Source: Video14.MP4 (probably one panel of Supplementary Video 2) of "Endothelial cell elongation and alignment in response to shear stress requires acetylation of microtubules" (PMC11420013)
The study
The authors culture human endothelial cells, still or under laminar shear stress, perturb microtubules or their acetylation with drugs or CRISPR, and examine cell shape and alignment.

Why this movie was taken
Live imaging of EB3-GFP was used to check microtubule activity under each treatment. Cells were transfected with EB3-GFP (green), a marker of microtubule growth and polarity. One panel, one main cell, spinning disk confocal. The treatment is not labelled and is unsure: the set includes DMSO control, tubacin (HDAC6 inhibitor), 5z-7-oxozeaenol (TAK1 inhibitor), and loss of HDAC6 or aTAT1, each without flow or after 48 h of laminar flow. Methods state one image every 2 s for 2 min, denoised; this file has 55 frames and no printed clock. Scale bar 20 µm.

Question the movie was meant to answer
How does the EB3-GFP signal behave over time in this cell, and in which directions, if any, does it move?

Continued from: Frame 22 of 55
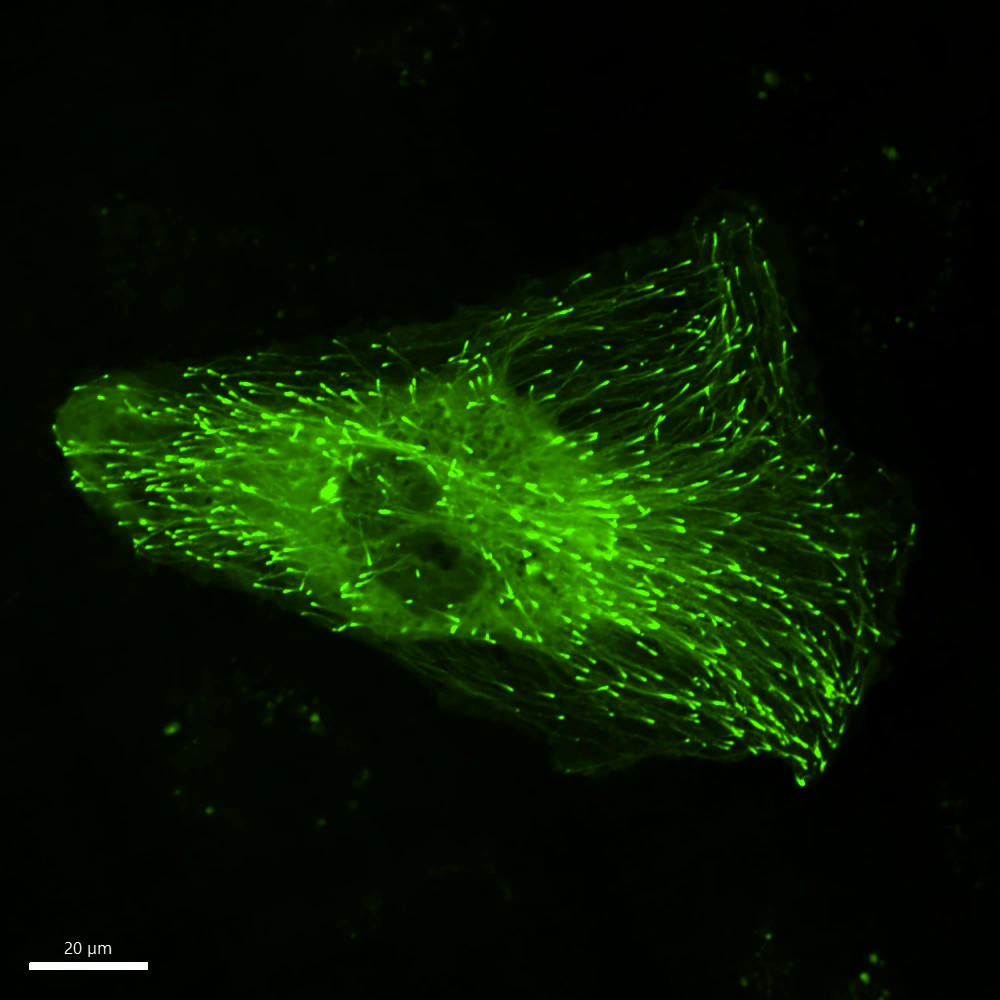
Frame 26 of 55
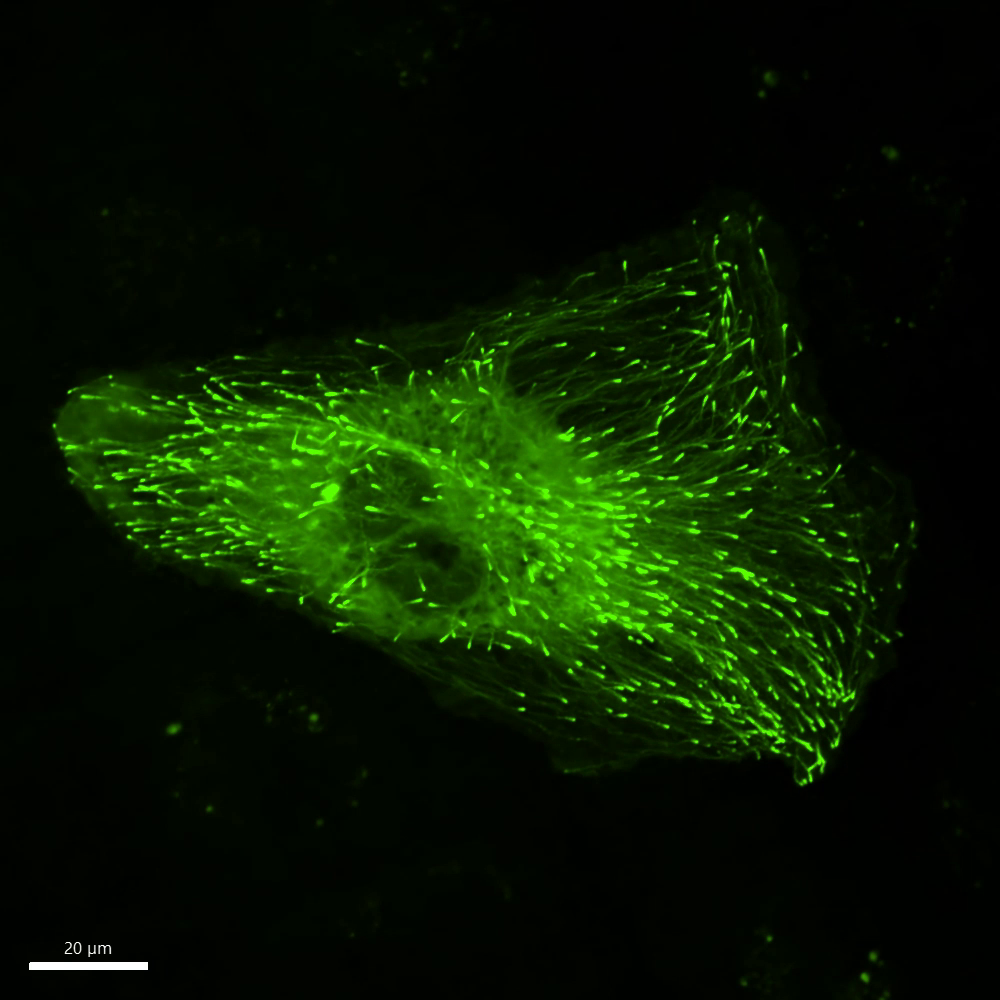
Microtubule growth continues outward without slowing. Isolated EB3-GFP comets on the fan's lower flank advance about 2 to 2.4 µm, and those along the upper side of the narrow end about 2 to 3 µm toward its tip, roughly 0.25 to 0.4 µm/s at 2 s per frame.

The stationary spot over the lower nuclear area now proves to be a growing end. It develops a trail and moves about 2.5 µm toward the near flank, so tubulin is adding at a normal rate; it may have just nucleated or tilted into the focal plane. Nearby, another comet grows toward the fan, while one over the upper nuclear area grows toward the narrow end, so polarity there remains mixed. A row of ends below the nucleus also grows crosswise, by about 1.5 to 2 µm.

At the fan's lower corner the signal looks hooked again, which revives the idea of microtubules bending against the cortex, though overlapping ends remain possible.

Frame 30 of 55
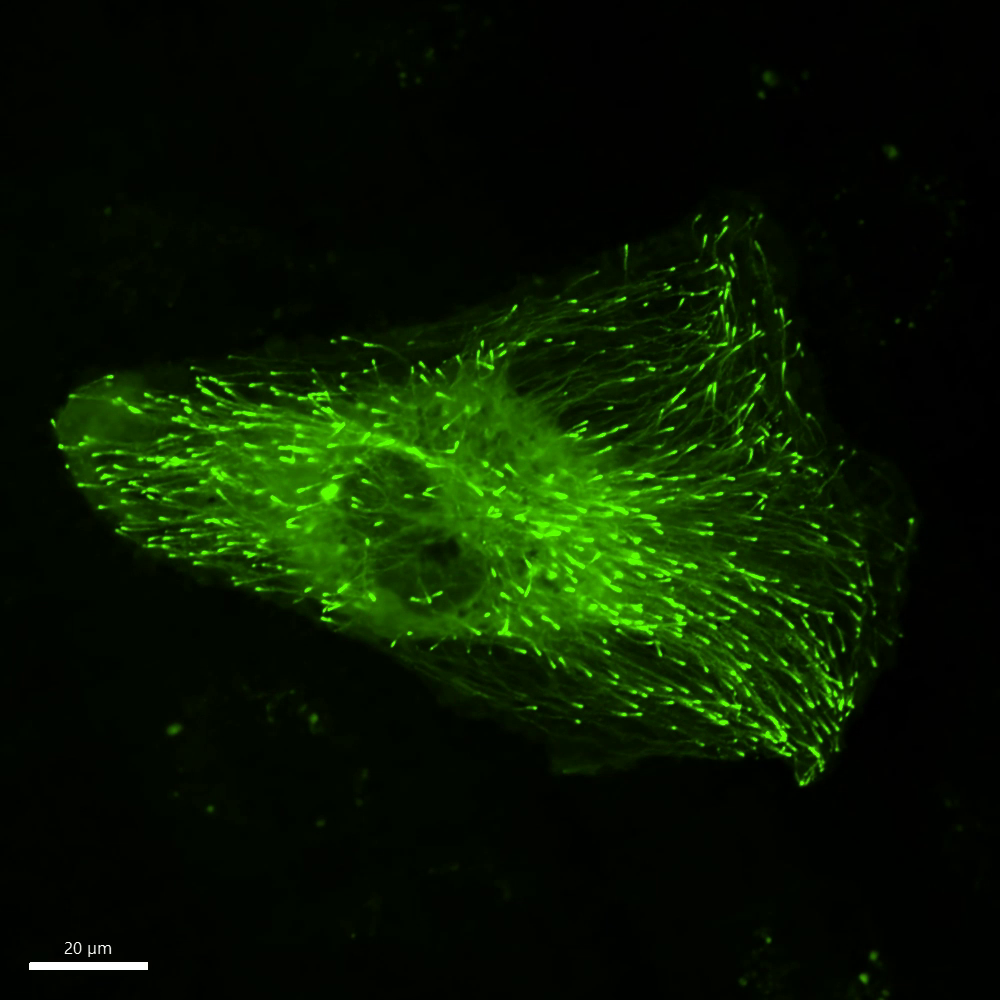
Microtubule ends keep growing outward in both arms, and arrival and loss at the margin are now visible together. EB3-GFP comets on the fan's lower flank advance about 2 µm, and those along the upper side of the narrow end about 1.5 to 3 µm toward its tip. Assuming 2 s per frame, growth remains in the earlier range.

At the fan's upper corner, where comets had been lost, several with trails leading back into the cell now point outward, so new ends probably replace those that stop. Farther along the broad margin, most of the few outermost comets have dimmed or gone. The crosswise row below the nucleus also thins as its ends leave the thick perinuclear cytoplasm. This happens roughly 10 µm short of the flank's edge, so the cortex is not what stops them; caps are probably lost as the ends enter the thin lamella, although leaving focus would look similar.

Over the lower nuclear area, the comet growing toward the near flank has reached others on different headings. Their tracks converge without visible deflection, so these microtubules probably cross at slightly different heights.

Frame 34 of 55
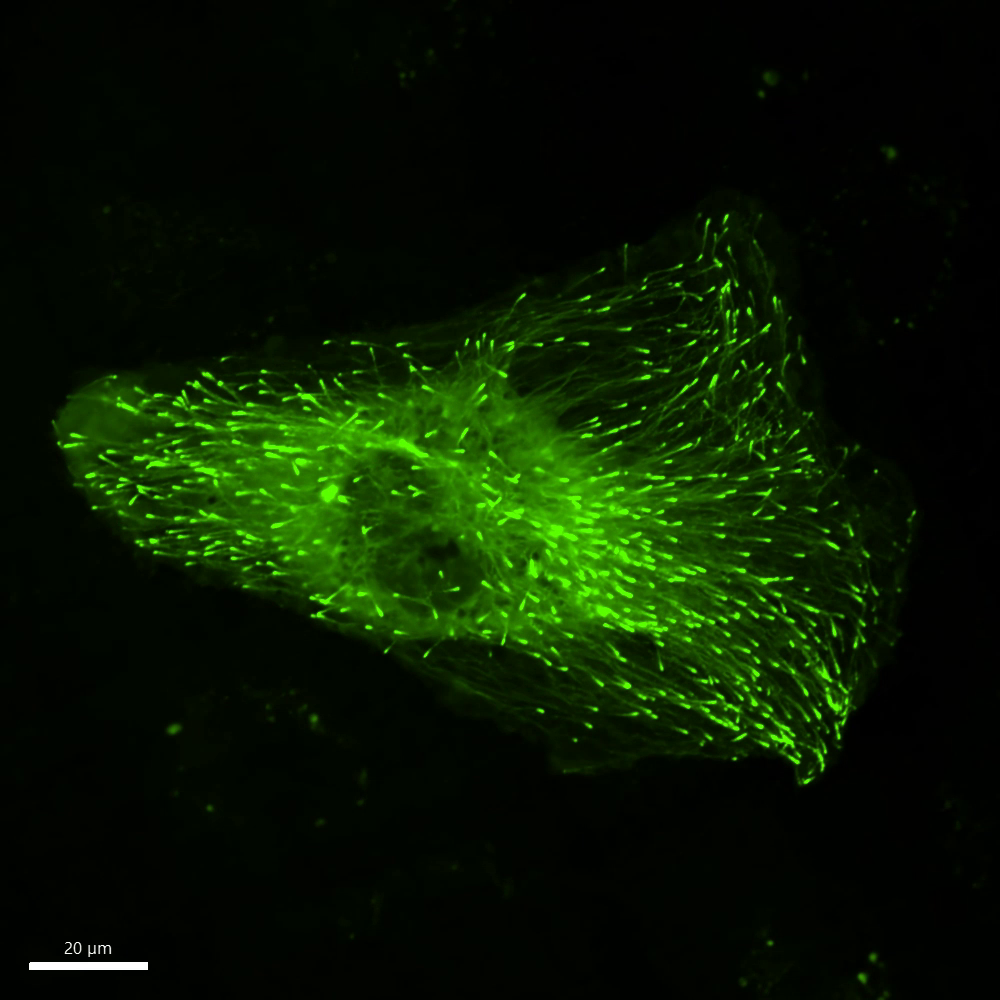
Microtubule growth stays outward and matched in both arms, and the fate of individual ends becomes clearer. EB3-GFP comets on the fan's lower flank advance roughly 2.5 to 3 µm, and those on the upper side of the narrow end about 1.5 to 2 µm toward its tip, so the pace still shows no lasting change at 2 s per frame.

At the fan's upper edge, one comet pointing straight at the flank stays in place and dims. That end has probably stopped and is losing its GTP-tubulin cap, which fits loss at the cortex better than drift out of focus.

Over the lower nuclear area, the comets that had converged now separate on different headings. This supports microtubules crossing at different heights rather than deflecting or stopping one another. Crosswise growth also extends into the lower fan, where a comet heads toward the near flank across its outward-growing neighbours, so the outward bias there is not absolute either.

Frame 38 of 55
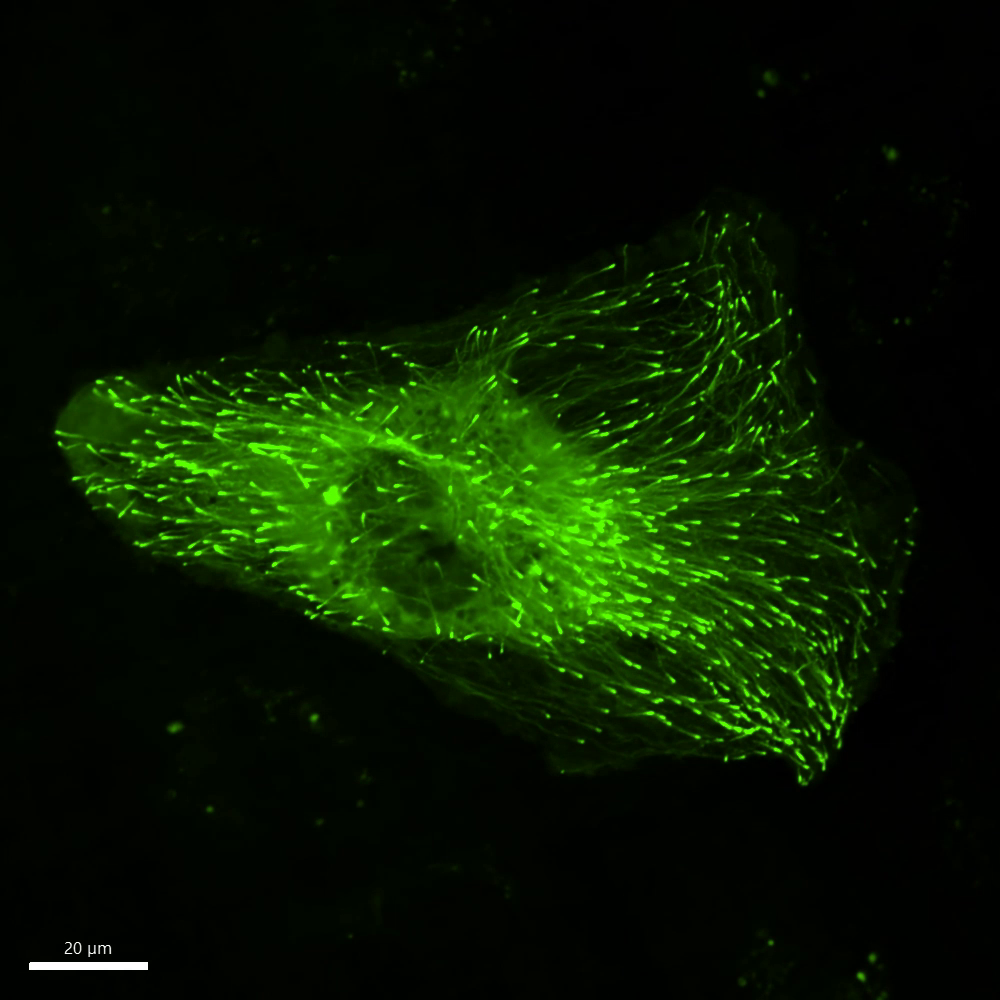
Microtubule growth persists at the same pace, and single ends now show two different fates at the cell edge. In the upper fan, an EB3-GFP comet advances about 2.5 µm toward the broad margin over four intervals (roughly 0.3 µm/s at 2 s per frame), and the narrow arm stays densely supplied with ends pointing to its tip.

Along the upper part of the broad margin, one end grows 3 to 4 µm following the edge, within about 2 µm of it, rather than stopping there, so here the cortex itself probably guides a microtubule. At the flank below the nucleus, by contrast, a crosswise comet covers about 1.5 µm to within 3 µm of the edge, then slows and dims. That order suggests growth stalled before the GTP-tubulin cap was lost. The static end at the fan's upper flank also fades further.

Crosswise growth is not confined to the lower side: above the nucleus, several parallel ends move 1.5 to 2.5 µm toward the upper flank, coming within about 4 to 5 µm of its edge.

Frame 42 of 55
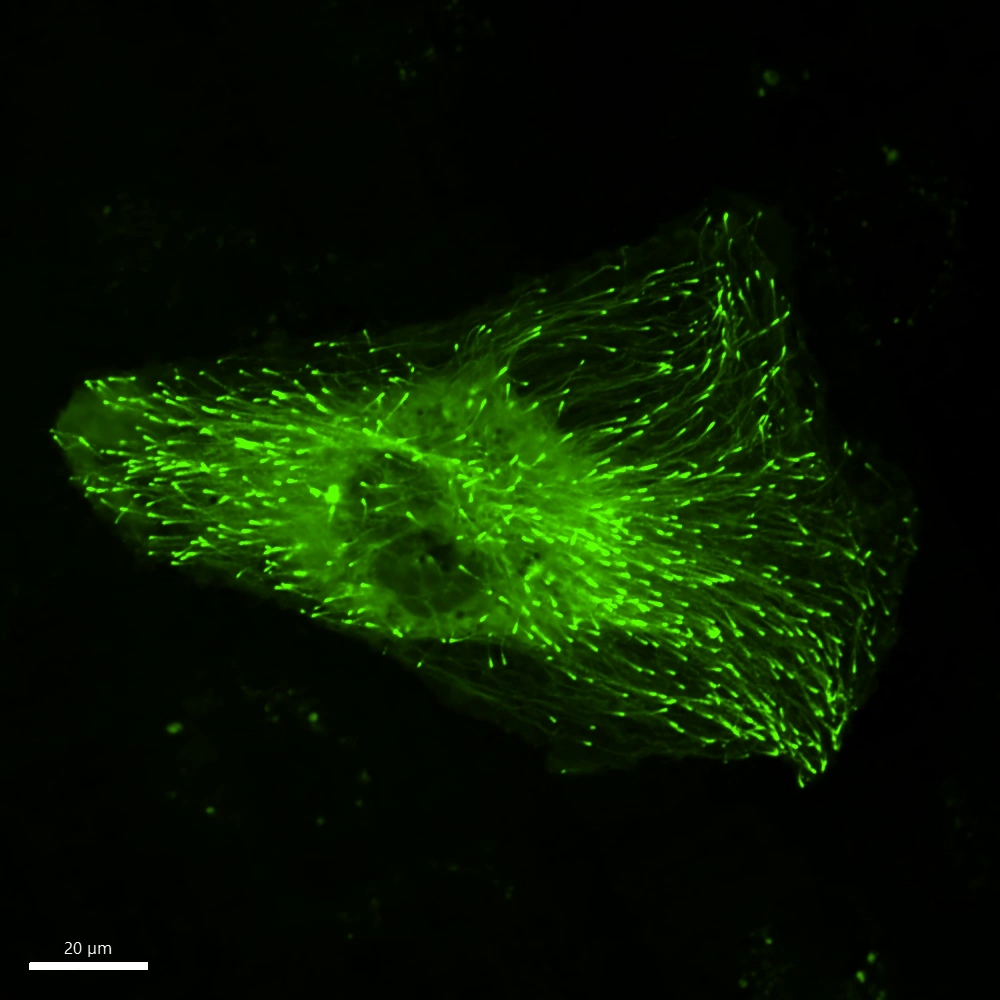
Microtubule growth continues outward at an undiminished pace, while crosswise ends near the upper flank slow and turn. EB3-GFP comets on the upper side of the narrow end advance nearly 2 µm toward its tip, and those in the lower fan about 2 to 3 µm toward the broad margin, within the earlier range at 2 s per frame.

Above the nucleus, the parallel ends that had been growing toward the upper flank now advance less than 1 µm. Some dim, probably because their GTP-tubulin caps shrink, but two stay bright and their tips bend toward the fan, some 4 to 5 µm short of the edge. An obstacle inside the flank, such as an actin bundle or neighbouring microtubules, may be deflecting them. On the opposite side, two neighbouring ends extend 1.5 to 2 µm from below the nucleus toward the near flank. The end guided along the broad margin dims after little further advance, so following the edge does not ensure lasting growth.

Over the lower nuclear area, one end still grows about 2 µm or more toward the narrow arm. A ragged bright patch drifts outward in the lower fan, probably several ends overlapping, though a small moving EB3-GFP aggregate is possible.

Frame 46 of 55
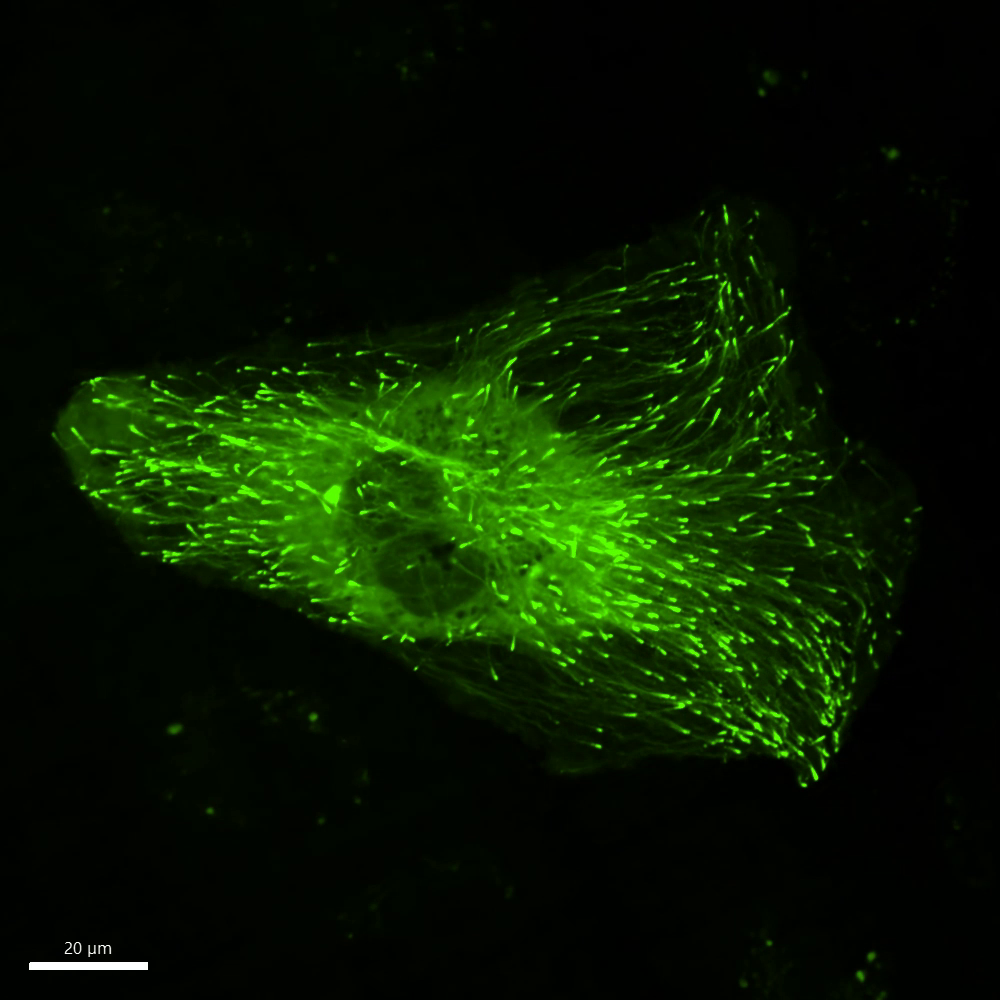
Microtubules keep growing outward at the earlier pace, while ends at the flanks and broad margin continue to turn over. A well-separated EB3-GFP comet in the lower fan advances almost 2 µm toward the broad margin, near 0.23 µm/s at 2 s per frame, and an end now grows into the comet-poor tip of the narrow arm.

Above the nucleus, one end that had slowed near the upper flank resumes growth: it advances about 2.5 µm (0.3 µm/s) along the flank toward the fan instead of farther toward the edge. A crosswise end can therefore be redirected onto the long axis without losing its cap. The two crosswise neighbours below the nucleus part ways. One dims and disappears, while the other creeps about 2 µm farther toward the flank and a new comet follows behind. At the fan's upper flank, a comet head fades while its faint trail seems to stay in place, so that microtubule may have paused rather than shortened at once.

The ragged patch in the lower fan loosens as it drifts, which favours overlapping ends over a compact EB3-GFP aggregate. The fan's lower corner still holds bright, nearly stationary comets.

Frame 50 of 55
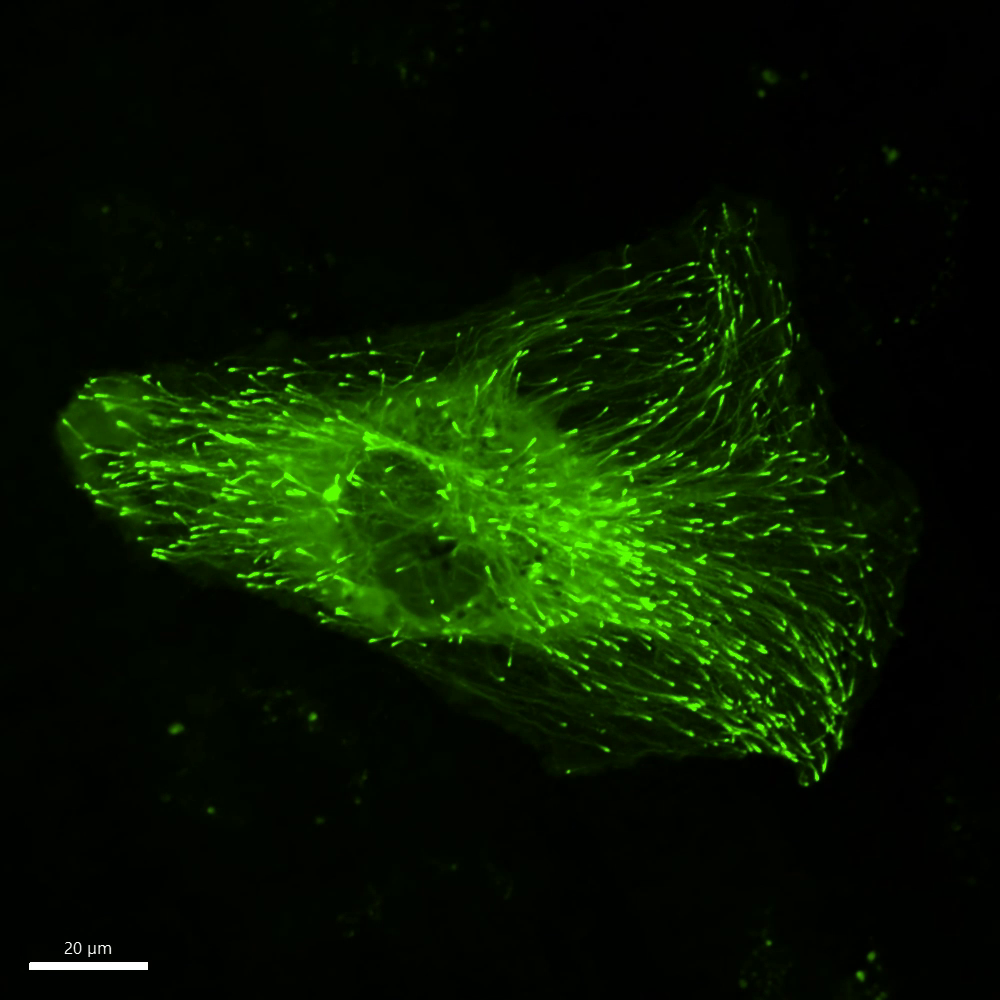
Microtubule growth continues outward at a similar pace, while ends near the cell edge keep turning over. In the narrow arm, the end that had entered the comet-poor tip grows about 2 µm farther, to within 3 µm of its margin, and another follows it in. An isolated EB3-GFP comet on the fan's lower flank advances about 1.6 µm the opposite way, or 0.2 µm/s at 2 s per frame, the low side of the earlier range.

Below the nucleus, the leading crosswise comet slows to about 1 µm in four intervals but stays bright, and its tip bends toward the fan some 7 µm short of the edge. The comet behind it continues almost 3 µm toward the flank. Nearer the narrow arm, a third comet that had crept to about 1 µm from the edge fades out. Crosswise ends therefore stop at the edge in one place and turn before reaching it in another, as they did above the nucleus. The outermost comet on the broad margin also fades, whereas the lower corner keeps its bright, nearly stationary signals.

Beside the lower nuclear area, one end grows away from the near flank, its trail pointing back toward that edge, so even crosswise polarity is mixed there, probably because microtubules bend or start from different origins.

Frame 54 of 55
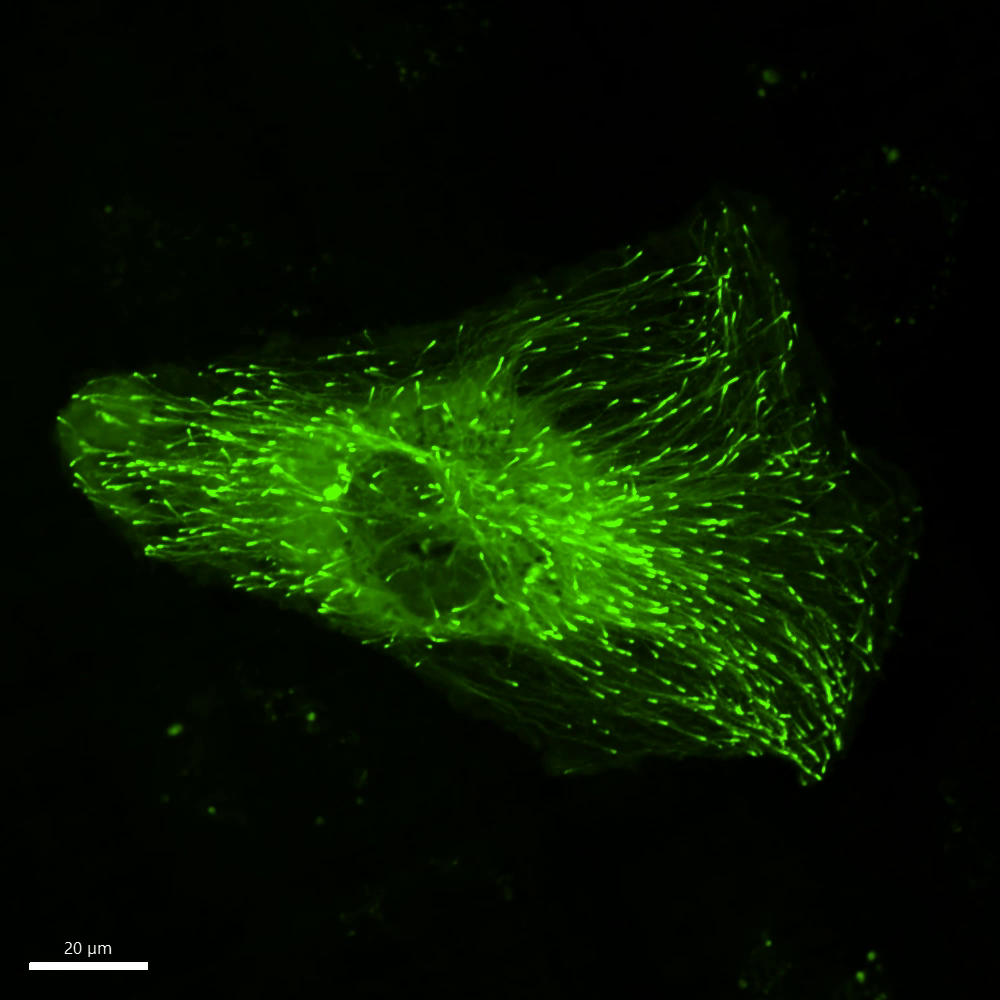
Microtubule growth remains outward and undiminished as the movie nears its end. An isolated EB3-GFP comet in the upper fan advances about 2.8 µm toward the upper flank, or 0.35 µm/s at 2 s per frame. Above the nucleus, other crosswise ends grow about 2 µm the same way, so the stalls seen there earlier did not end growth toward that flank, and the redirected end keeps growing along it.

Below the nucleus, the two crosswise ends meet different fates. The leading one, now bent parallel to the flank, speeds up again and grows about 2.5 µm toward the fan. The one behind hardly moves, then disappears about 10 µm short of the edge, probably losing its GTP-tubulin cap. Over the lower nuclear area, another end grows about 2 µm toward the narrow arm, curving near the nuclear border. The fan's lower corner still holds bright, nearly stationary ends.

Across the movie, plus-end growth is persistent and biased toward both ends of the cell, with a crosswise minority whose ends either stop or turn onto the long axis. Without a control, this cannot identify the treatment.

